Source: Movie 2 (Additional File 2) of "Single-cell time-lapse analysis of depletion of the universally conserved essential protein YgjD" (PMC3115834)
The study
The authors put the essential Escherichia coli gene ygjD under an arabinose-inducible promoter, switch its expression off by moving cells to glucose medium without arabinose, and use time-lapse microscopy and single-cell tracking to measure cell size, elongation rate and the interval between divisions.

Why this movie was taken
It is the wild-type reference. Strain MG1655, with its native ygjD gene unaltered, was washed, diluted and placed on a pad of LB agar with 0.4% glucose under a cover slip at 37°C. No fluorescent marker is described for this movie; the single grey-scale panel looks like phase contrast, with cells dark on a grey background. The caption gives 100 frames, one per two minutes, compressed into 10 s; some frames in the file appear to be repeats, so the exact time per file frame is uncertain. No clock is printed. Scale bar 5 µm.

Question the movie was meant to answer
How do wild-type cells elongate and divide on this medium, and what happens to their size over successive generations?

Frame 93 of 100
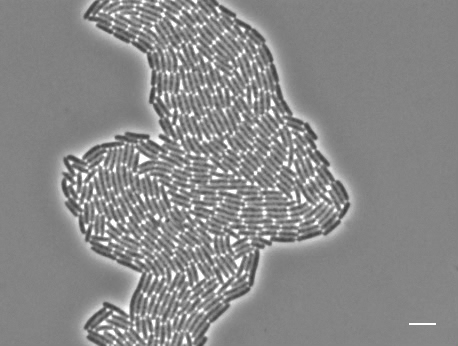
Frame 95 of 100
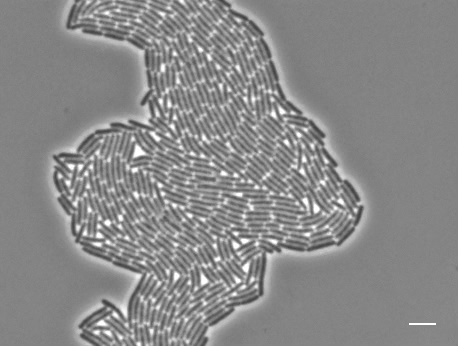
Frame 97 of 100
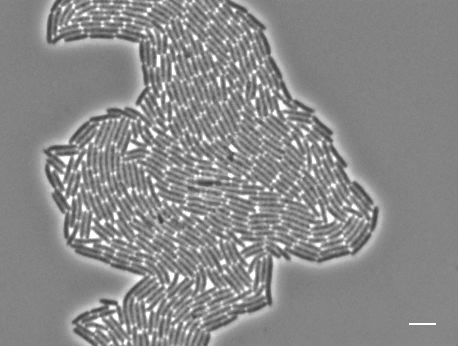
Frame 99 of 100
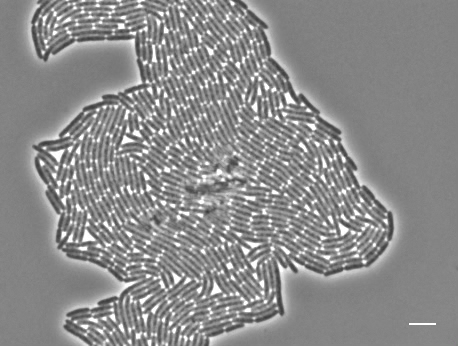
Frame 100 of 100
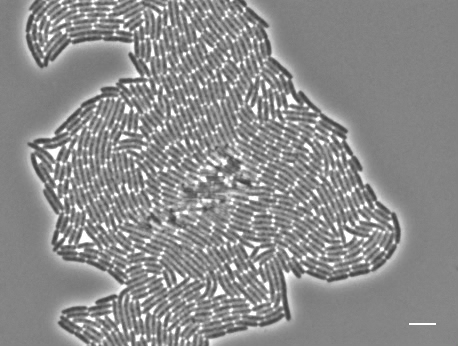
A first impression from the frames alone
Out-of-plane escape spreads much faster than the cells grow. The central site is about one short rod long at frames 96-97, an irregular streak of roughly 11 µm at 99, and scattered patches over 12-13 µm among blurred rods at 100. A colony with an 11-frame doubling gains only about 20% area in three frames, so new cell mass cannot account for the spread. Inference: one lifted rod may remove bracing or wedge its neighbours, so stored compression is released as a cascade. The neighbouring rods stay sharp, which argues against defocus.

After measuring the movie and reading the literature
Second cell layer spreads fast; growth could supply it
In the one wild-type E. coli colony filmed, a piled-up patch in the crowded middle spreads over about 13 µm in four frames, faster than its first cell could lengthen, but growth of all the cells within about 13 µm is enough to supply it, so a sudden release of stored pressure is not required, though it is not excluded close to the patch.

First, what could not be tested: there is one untreated wild-type colony, one focal plane and a frame every two minutes. Upward movement, pressure and the cause of spread are inferred.

The spread is real. In the crowded waist a dark rod at frame 97 becomes an 11 µm streak at 99 and patches over about 13 µm at 100. No frames repeat and the rest of the field is sharp at 98-100. The first rod's own elongation could not do this, so neighbours also leave the layer. It is not one front: four sites are seen, and the south-west dot predates the central rod.

The first reader held that new cell mass could not account for this. The fair comparison is with all cells whose growth must go somewhere. I measured in-plane motion through circles around the site. Before frame 95 the region expands at 6-7% per frame; from 97 expansion within 6 µm stops and turns slightly negative. The missing area within 11 µm is 53, 207, 389 and 582 px per frame over 96-100. Growth inside a 13 µm disc supplies about 985 px per frame, so it suffices. The method recovered an artificial sink and held for other flow settings and centres. It assumes growth stays at 6.4%.

Evidence against a purely growth-fed reading: within 7.5-9 µm, loss slightly exceeds local growth in the last interval (382 vs 322 and 569 vs 503 px), with the same sign in every flow setting. Neighbours pushing inward could do this, but so could a small local pressure release. Two control circles to the east also lost expansion, probably because they touch the patch.

Evidence against a one-rod cascade: between 9 and 13 µm no large extra expansion appears; one of four sites (south-west) waited about one rod long until 99-100 with no measurable loss; and the chloramphenicol site stayed small. That last colony was drug-treated, so it is weak evidence. Of five other movies, one shows a second-layer site and none a fast spread.

The source paper describes growth in a two-dimensional plane, and its wild-type tree stops near 165 minutes, before this event. Several unrelated-by-caption supplements were not opened. The nearest known work is PMC4208374, which describes this transition under agarose; PMC3498271 shows a similar enlarging dot. What remains is a local area budget for one colony and one waiting site: modest, and ordinary in kind.

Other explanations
1. Stored compression released as a cascade from one rod: about 15%. For: accelerating loss (53, 207, 389, 582 px) and slight inflow within 9 µm. Against: growth is sufficient; no large expansion seen at 9-13 µm; the 4 sites do not start as one front; the SW site waited; the chloramphenicol site stayed small, though that colony was drug-treated and smaller. Inside 9 µm this rival is untested.
2. Every rod lifts independently: about 6% as the whole story. For: SW, NE and S sites start apart. Against: the central streak enlarges contiguously; two-minute frames cannot order single rods.
3. Defocus or drift: under 2%. Other regions are sharp at 98-100.
4. Lysis or debris: about 2%. Lysing cells in the FldA movie become dark clumps and pale ghosts; different appearance here.
5. Flow-tracking failure in the blurred patch: affects small circles; R=50-70 mostly cross sharp cells and the synthetic sink was recovered, but real blur was not simulated. About 3% that it changes the conclusion.

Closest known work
Nearest: PMC4208374 (Grant 2014; opened at passages). Same: E. coli between glass and agarose starts a second layer near the centre, the visible area growth rate drops, simulations give a very rapid transition, and growth, friction, agarose elasticity and rod buckling explain it. Different: no area budget around a single site, or waiting site, in the passages read.
PMC3498271 (Su 2012; opened at passages). Same: a grey dot at the centre under phase contrast enlarges into a denser two-layer core. Different: followed over hours, no flow measurement.
PMC8599862 (Nijjer 2021; opened at passages). Same logic: rim growth compresses and expands a verticalised core, and verticalising cuts basal pressure. Different: V. cholerae biofilm with matrix and adhesion.
Seen only as search abstracts, not opened: PMC5856753, PMC6411370 and PMC12106844.
Left as new: the local area-loss numbers for one colony, and one site that waited. Unread parts of these papers may hold either.

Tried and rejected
First dark-pixel detector failed because dark edge cells set the threshold. Its replacement printed faulty per-patch lists and an 'ext' that mixes sites; neither is used. Affine divergence on rings mixes sink and growth; replaced by circle flux. Local-correlation area is confounded by soft frames 95 and 97.
Against my reading or its controls: inflow within R=50 at 99-100; loss still rising 569-622 px from R=50 to 70 in that interval. Two control centres also lose expansion at R=40 late: (260,150) falls from about 0.067 to 0.040-0.042 and (270,200) from about 0.07 to 0.043-0.050 in 97-99. These circles reach the patch's eastern edge, which may explain it, but they are not clean controls. Centre (150,150) is low early (0.029 at 92, near the colony edge). Apparent loss at large R before frame 90 (up to 312 px) is probably the circle leaving the smaller colony. Grey blur flanks the SW rod at 96-99, so more cells may already overlap there than the dark rod shows. The ygjD+ control's dark count is 0-44 px, with 44 in its last frame and no patch visible by eye.

